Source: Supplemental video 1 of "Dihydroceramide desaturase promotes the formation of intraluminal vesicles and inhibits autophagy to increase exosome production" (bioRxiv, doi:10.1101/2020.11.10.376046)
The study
The authors express exosome markers in the dorsal half of Drosophila larval eye imaginal discs, using the DE-GAL4 driver, and count marker puncta away from that half. They test what the dihydroceramide desaturase Ifc (human DEGS1), which converts dihydroceramide to ceramide, does to exosome production.

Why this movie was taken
To follow the marker live, in addition to fixed, stained discs. An eye disc kept ex vivo overexpresses wild-type Ifc tagged with mCherry; a companion movie shows a control disc expressing mCherry-CAAX. Green is GFP-CD63, the exosome marker; no red channel is visible in the frames. Single panel, spinning disc confocal, 40X objective. The methods give one image every 5 min for 80 min, but no clock or scale bar is visible and the frame count does not clearly match. White arrowheads appear in some frames; what they mark is not explained. The disc's orientation is not labelled.

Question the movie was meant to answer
Where are GFP-CD63 puncta seen in and around a living disc overexpressing Ifc, how many are there, and do they change position or number over time?

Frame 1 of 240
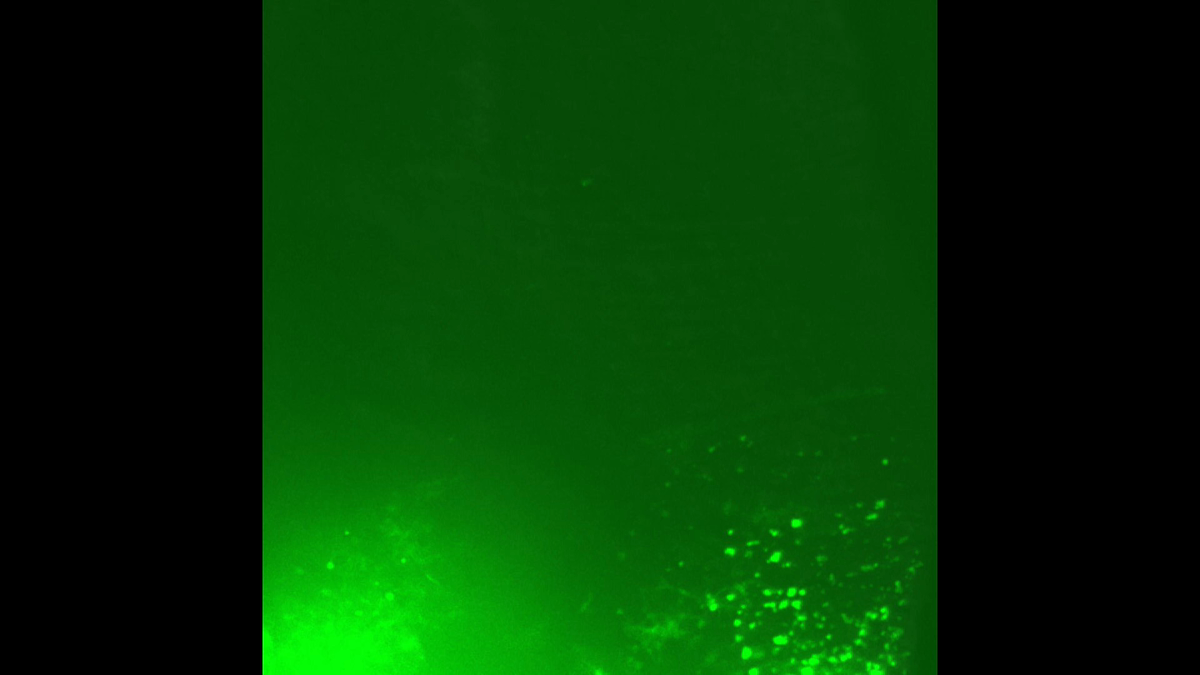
The eye disc is an epithelial sac in which DE-GAL4 drives GFP-CD63 and Ifc-mCherry in the dorsal half only. CD63 is a tetraspanin that concentrates in multivesicular endosomes, where the membrane buds inward to form small vesicles. If the endosome fuses with the plasma membrane, these vesicles escape as exosomes; if it fuses with a lysosome, they are degraded. In other cells, ceramide promotes this inward budding, so extra Ifc, by converting more dihydroceramide to ceramide, might raise exosome output. Because ventral cells do not make the marker, puncta there would probably have come from dorsal cells.

At the start, the marker is concentrated in two neighbouring regions. One glows almost continuously, with a few puncta at its margin, as expected of strongly expressing tissue partly out of focus. The other holds dozens of discrete puncta of varied size. The larger ones are probably endosomal compartments inside cells, since single exosomes are too small to resolve. Smaller, dimmer puncta thin out beyond this group. Most of the remaining field is nearly empty apart from one faint, isolated spot and two much dimmer specks, one farther out and one nearer the tissue, that are too weak to trust in a single image. The spot is a candidate for released material, but the disc's boundary is unmarked, and one frame cannot show secretion or movement.

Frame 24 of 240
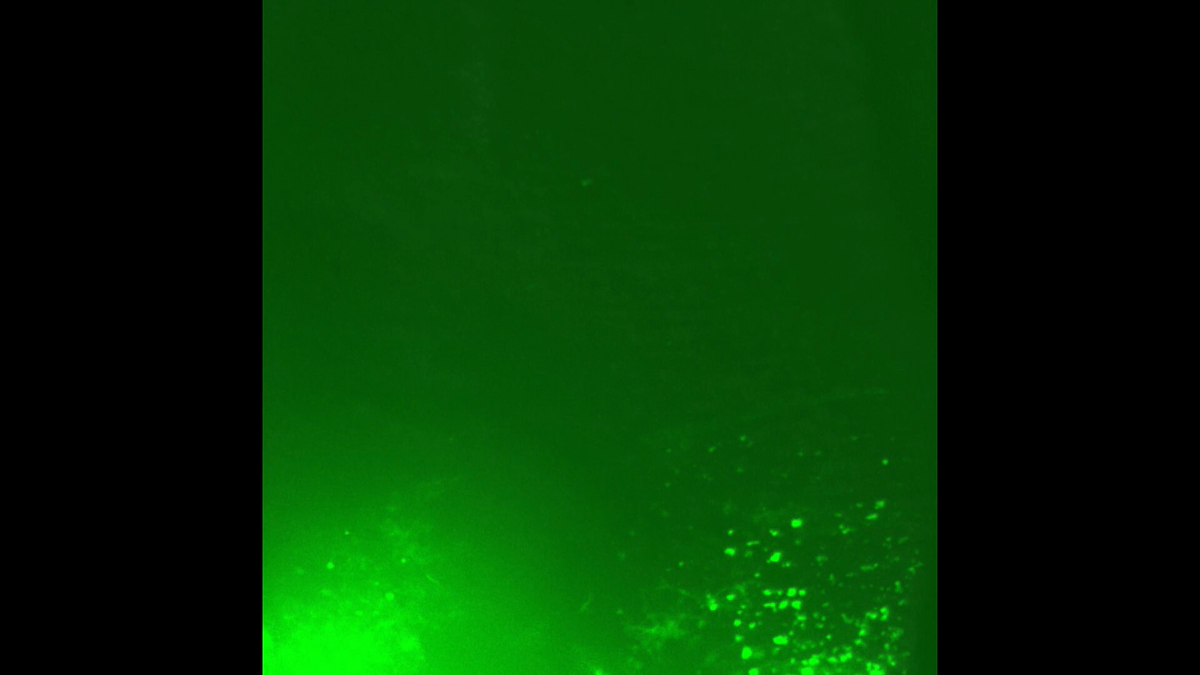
The GFP-CD63 compartments did not visibly change over this interval. The large, probably endosomal puncta keep their sizes and spacing, the small, dim puncta beyond them stay in place, and the isolated candidate for released material has neither moved nor been joined by others. No punctum can be seen leaving the strongly expressing tissue, fusing or disappearing.

This stillness says little yet about secretion. In other living cells, endosomes commonly shift within seconds to minutes, and a free vesicle in fluid would diffuse. Such exact persistence, even among the smallest puncta, therefore suggests that very little real time has passed, perhaps because one recorded image is being held over many movie frames. If several minutes did pass, the puncta would instead have to be confined, whether within cells or attached to tissue. The frames cannot separate these possibilities, so this interval serves as a baseline for later changes in number or position.

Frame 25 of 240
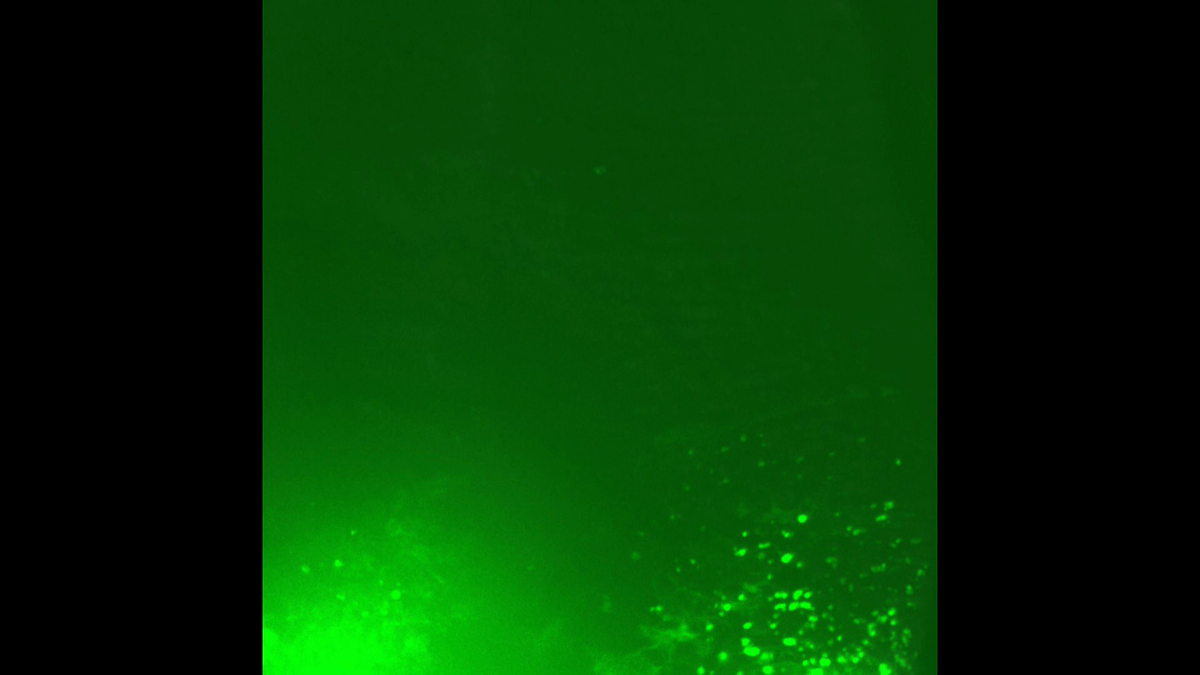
The GFP-CD63 compartments have moved for the first time, mostly together. The larger puncta of the group keep their neighbours while shifting sideways, and those in the brightest tissue shift about half as far, as expected if the disc drifted and deformed. Because this happened in one step after 23 unchanging intervals, the earlier stillness almost certainly came from one recorded image being held, not from confined puncta. The real time elapsed is uncertain.

The preserved arrangement suggests that most large puncta are held in cells or attached to tissue. One large punctum shifted differently from its nearest neighbours, so it may have been carried along the cytoskeleton. Several others look rounder or fuller and some small ones appear or fade, but a slight focus change would do the same, so this is not evidence of new exosomes.

The isolated candidate for released material persists as a single spot. It moved farther than most puncta and, unlike the group, also outward, away from the strongly expressing tissue. The two much dimmer specks near it take similar outward steps, so distant tissue or fluid may be moving as a whole rather than one vesicle cluster moving by itself. All remain nearby, which suggests that they are not diffusing freely.

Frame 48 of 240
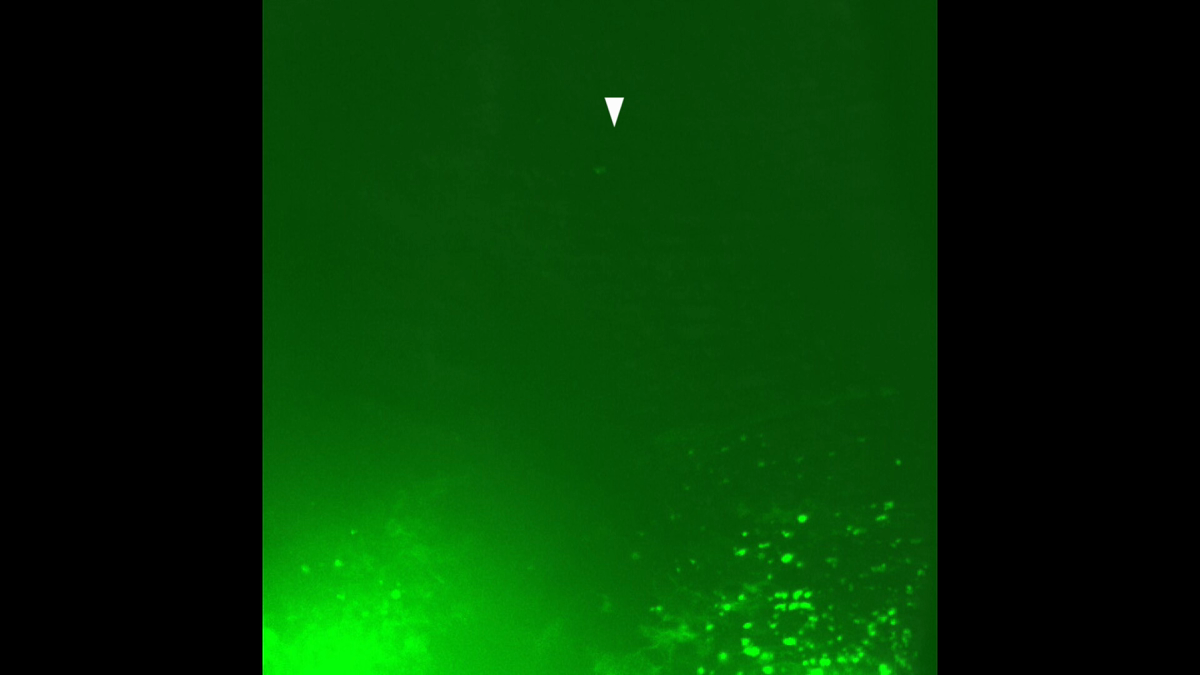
The GFP-CD63 compartments show no visible change. The large, probably endosomal puncta and the small ones beyond them keep their positions, as expected if one recorded image is again being held, so this stillness says nothing about endosome transport or secretion.

An arrowhead now sits near the isolated punctum, suggesting that the authors want this candidate for released material followed. The arrowhead drifts slightly but the punctum does not, so that drift is not vesicle motion. The punctum stays faint and slightly elongated, and nothing joins it; the two much dimmer specks also stay where they were. Because a lone exosome is below the resolution limit and usually dim, the signal could be a cluster of released vesicles on the tissue surface, or vesicles taken up into an endosome of a receiving cell. It could also lie in a marker-expressing cell or cell fragment. Without membrane outlines or a marked dorsal boundary, these remain open, and its origin was not captured.

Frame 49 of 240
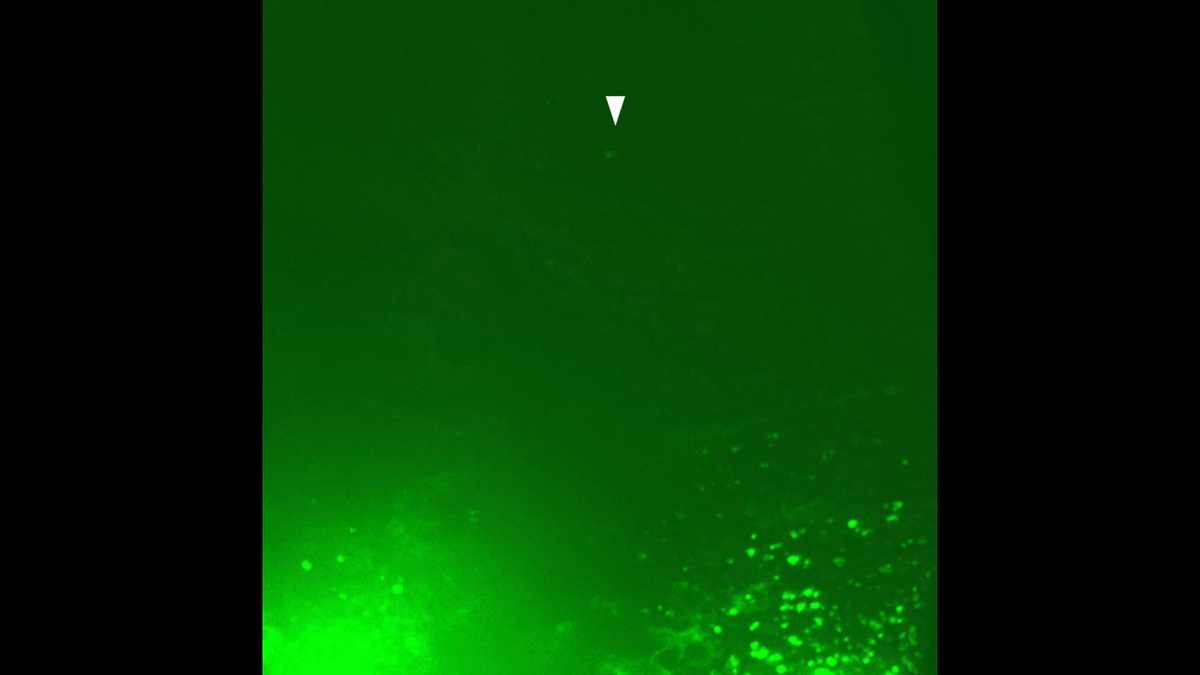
One large GFP-CD63 compartment has moved well beyond its neighbours, while the rest of the puncta group drifted sideways together. It shifts about six times as far as the surrounding puncta and ends beside a different group. Transport of an endosome along microtubules or movement of its host cell could explain this, though with no intermediate images its path and identity are inferred. The brightest tissue hardly takes part in the sideways drift, so the two regions already move differently and the disc is deforming or its layers are sliding. Most other large puncta keep their arrangement, so they remain confined, with modest regrouping inside one cluster.

The candidate for released material steps outward again, which the group does not. The two dimmer specks, one farther out and one nearer the tissue, step the same way. Shared outward motion points to a moving tissue surface or fluid carrying all three, and makes transport of a single vesicle cluster or one crawling cell less necessary. The short, ordered displacement does not look like free diffusion. A few dim puncta near the brightest tissue become visible, which focus change could explain. No compartment is seen fusing with a membrane, so secretion itself remains undemonstrated.

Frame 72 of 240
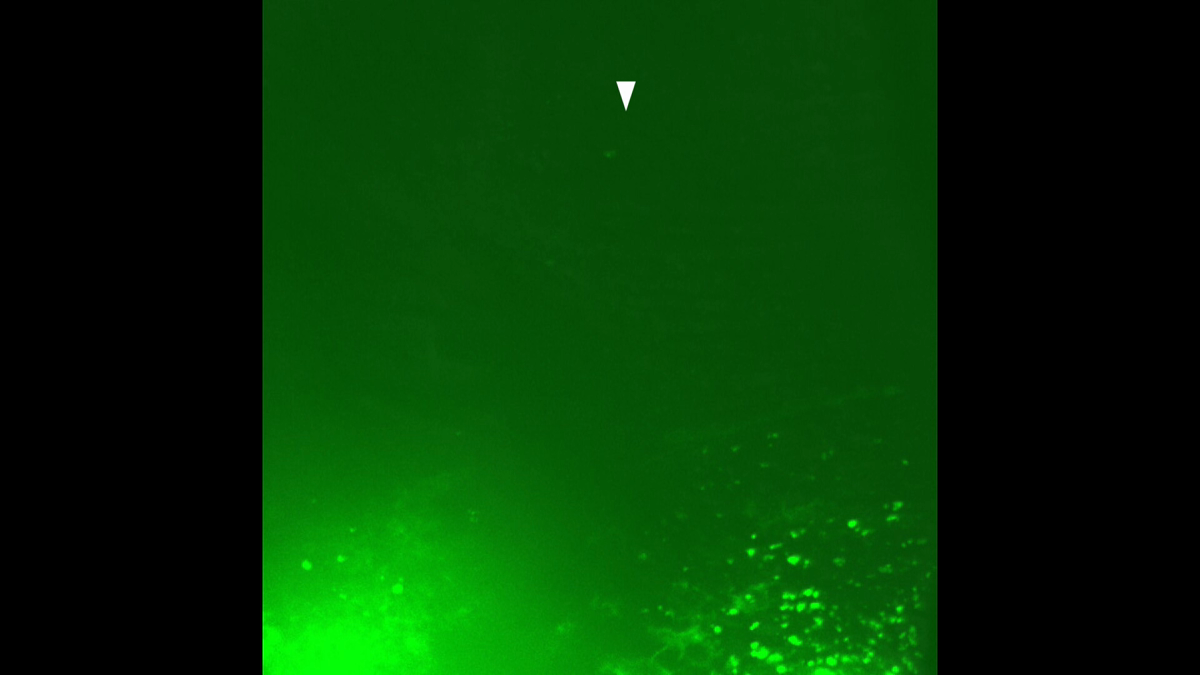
The GFP-CD63 compartments did not visibly change: the large, probably endosomal puncta, the dim ones beyond them and the faint candidate for released material all keep their places. Since steps came at frames 25 and 49, each recorded image seems to be held for 24 frames, so this stillness cannot tell us whether endosomes are moving or secreting. The arrowhead moves away from the candidate punctum while the punctum stays put, so the pointer's path is not vesicle transport.

The dimmer speck between the candidate and the strongly expressing tissue is a little clearer in this image than before. It persists through the hold, but repeats of one image add no support; its reappearance along the same outward path over three recorded images is better evidence that it is real. It could be a second cluster of released vesicles, or marker within a cell. Its origin is equally unknown, and a few such specks do not show increased output without the control disc.

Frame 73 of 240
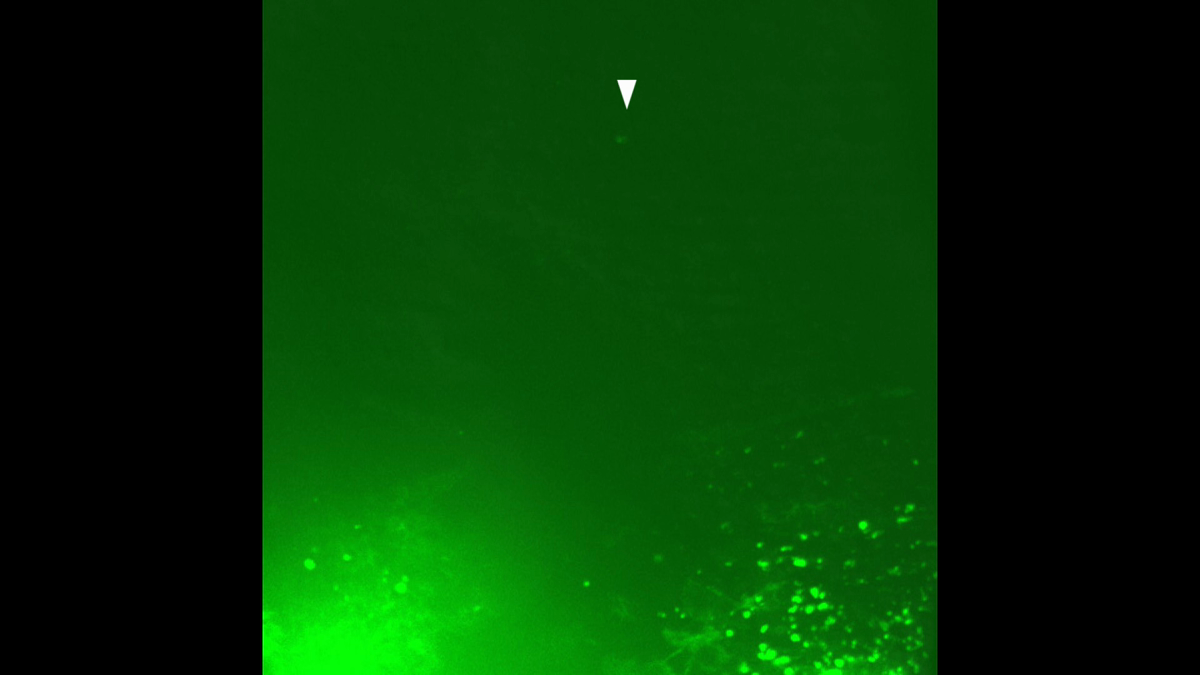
The candidate for released GFP-CD63 has moved again, farther from the strongly expressing tissue than the drift of the disc explains. This third outward step is nearly as long as the last two, and the dim speck farther out matches it closely. Two spots keeping almost the same spacing while moving together favour one moving tissue surface, or vesicles carried by fluid, over separate crawling cells. The dimmer spot nearer the tissue does not clearly reappear; two weak grains lie about where it should be.

Most large, probably endosomal compartments keep their neighbours and shift sideways more than the brightest tissue does, while some dim puncta beyond them shift out of step, suggesting local mobility or focus change. A compact punctum now stands between the two expressing regions where none was evident. It could be released material, but an endosome or cell entering the focal plane would look the same. Fine marker-bearing strands nearby have also changed shape, perhaps reflecting remodelled cell processes. No release event was captured.

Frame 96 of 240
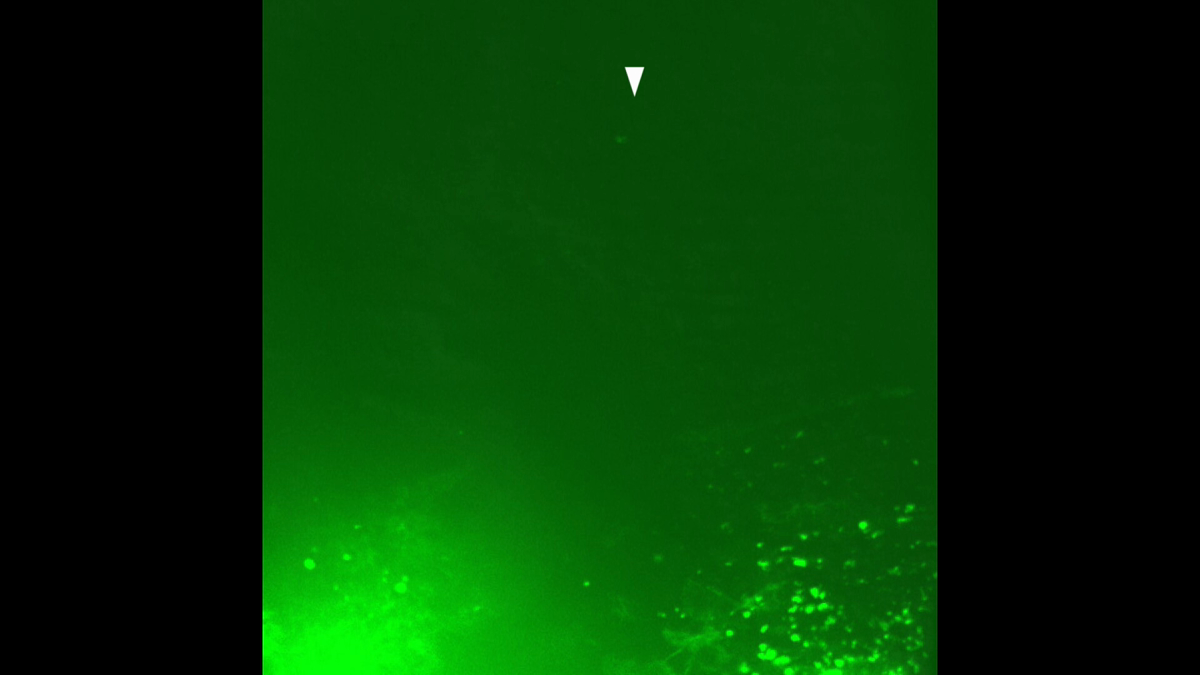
The GFP-CD63 compartments did not visibly change: the large, probably endosomal puncta, the compact punctum between the expressing regions, the fine strands and the faint candidate for released material all keep their places. This again fits one recorded image being held, so it says nothing about whether endosomes move or secrete. Only the arrowhead travels, farther outward from the candidate, and that is not vesicle transport.

If each hold represents the 5 min interval given in the methods, the 240 frames contain about ten recorded images, fewer than an 80 min series should give, so the timing remains uncertain. On that assumption, a free exosome-sized vesicle in open fluid would be expected to diffuse tens of micrometres between images and probably leave the focal plane. The candidate's reappearance as one spot after each step, if it is the same spot, therefore favours material attached to tissue, held in matrix or carried inside a cell.

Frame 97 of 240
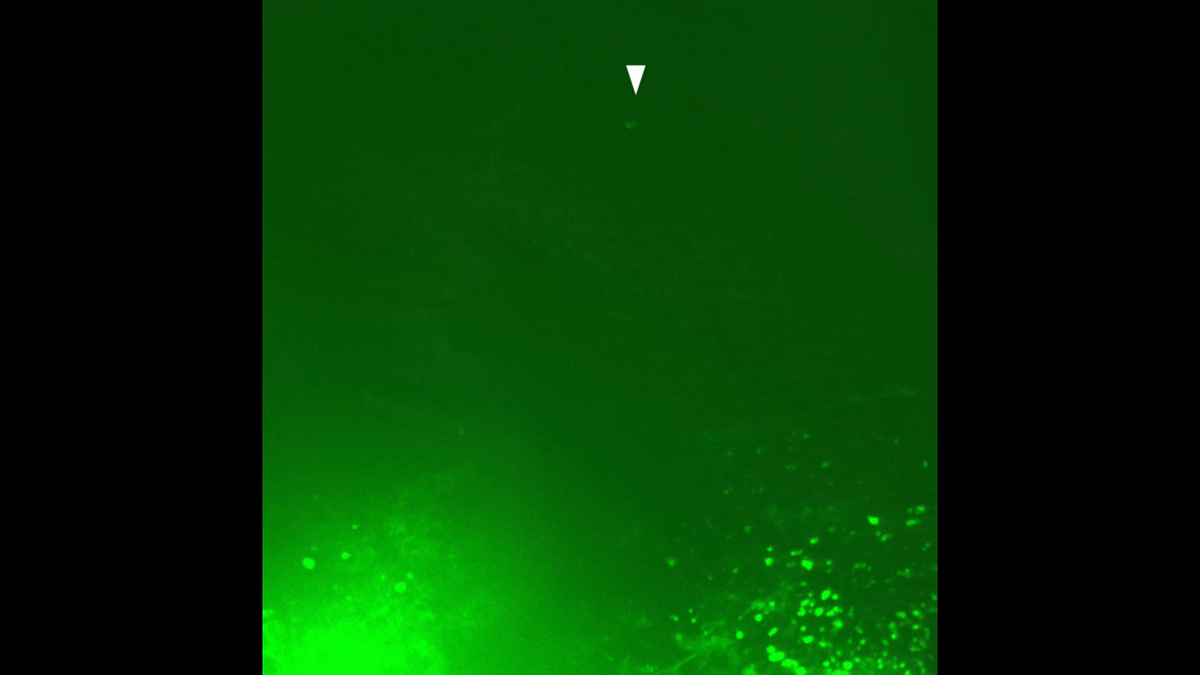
The two marker-expressing regions continue to move differently. The puncta group shifts sideways largely as a unit, small dim puncta included, while the large compartments in the brightest tissue do not measurably move. Local deformation of the disc, or overlapping layers sliding past each other, would explain this better than uniform drift. Most compartments keep their neighbours, so they remain held in cells or attached to tissue.

The candidate for released GFP-CD63 shares that sideways shift but moves outward for the fourth time, which the group does not. The dim speck farther out moves outward by about the same amount, though it is fainter here. This shared motion favours deformation or flow that is stronger far from the expressing tissue over a single crawling cell, and directed vesicle transport is not shown. The candidate stays single and faint.

The compact punctum between the regions is no longer evident. Seen in only one recorded image, it probably passed through focus or moved away, so it does not support accumulating exosomes. Some fine strands also fade or change shape, through remodelling of cell processes or a focus change. No release event is visible.

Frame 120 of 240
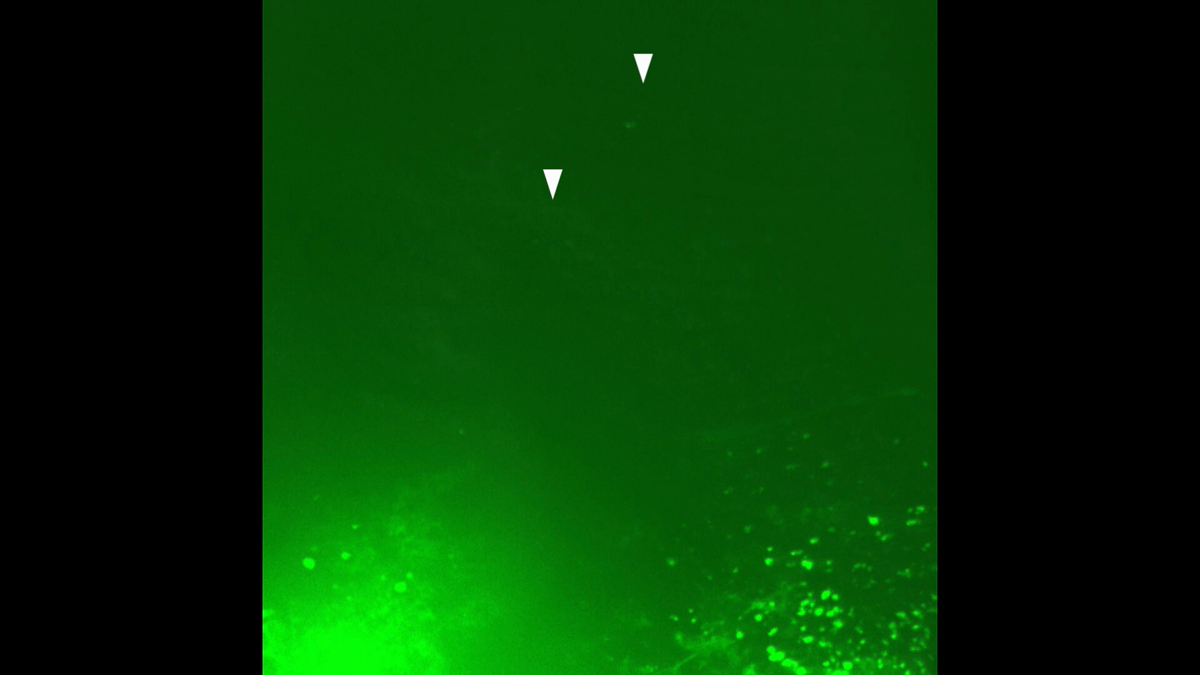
The GFP-CD63 compartments did not visibly change: the large, probably endosomal puncta, the fine strands and the faint candidate for released material all keep their places. One recorded image is again being held, so neither endosome transport nor secretion can be judged.

A second arrowhead now appears between the candidate and the strongly expressing tissue, suggesting that the authors follow another piece of marker there. No compact punctum stands out beneath it, only a few barely visible grains within a faint, diffuse band already present at frame 97, so no vesicle cluster has newly arrived. The grains could be scattered vesicles held on the tissue, marker in thin cell processes, or weak background from cells out of focus. This is roughly the territory of the dim second spot seen earlier, but identity cannot be established. If a distinct punctum emerges here in the next recorded image, a second mobile source of marker would become more credible. Both arrowheads drift while the signal stays put, so their paths are not vesicle motion.

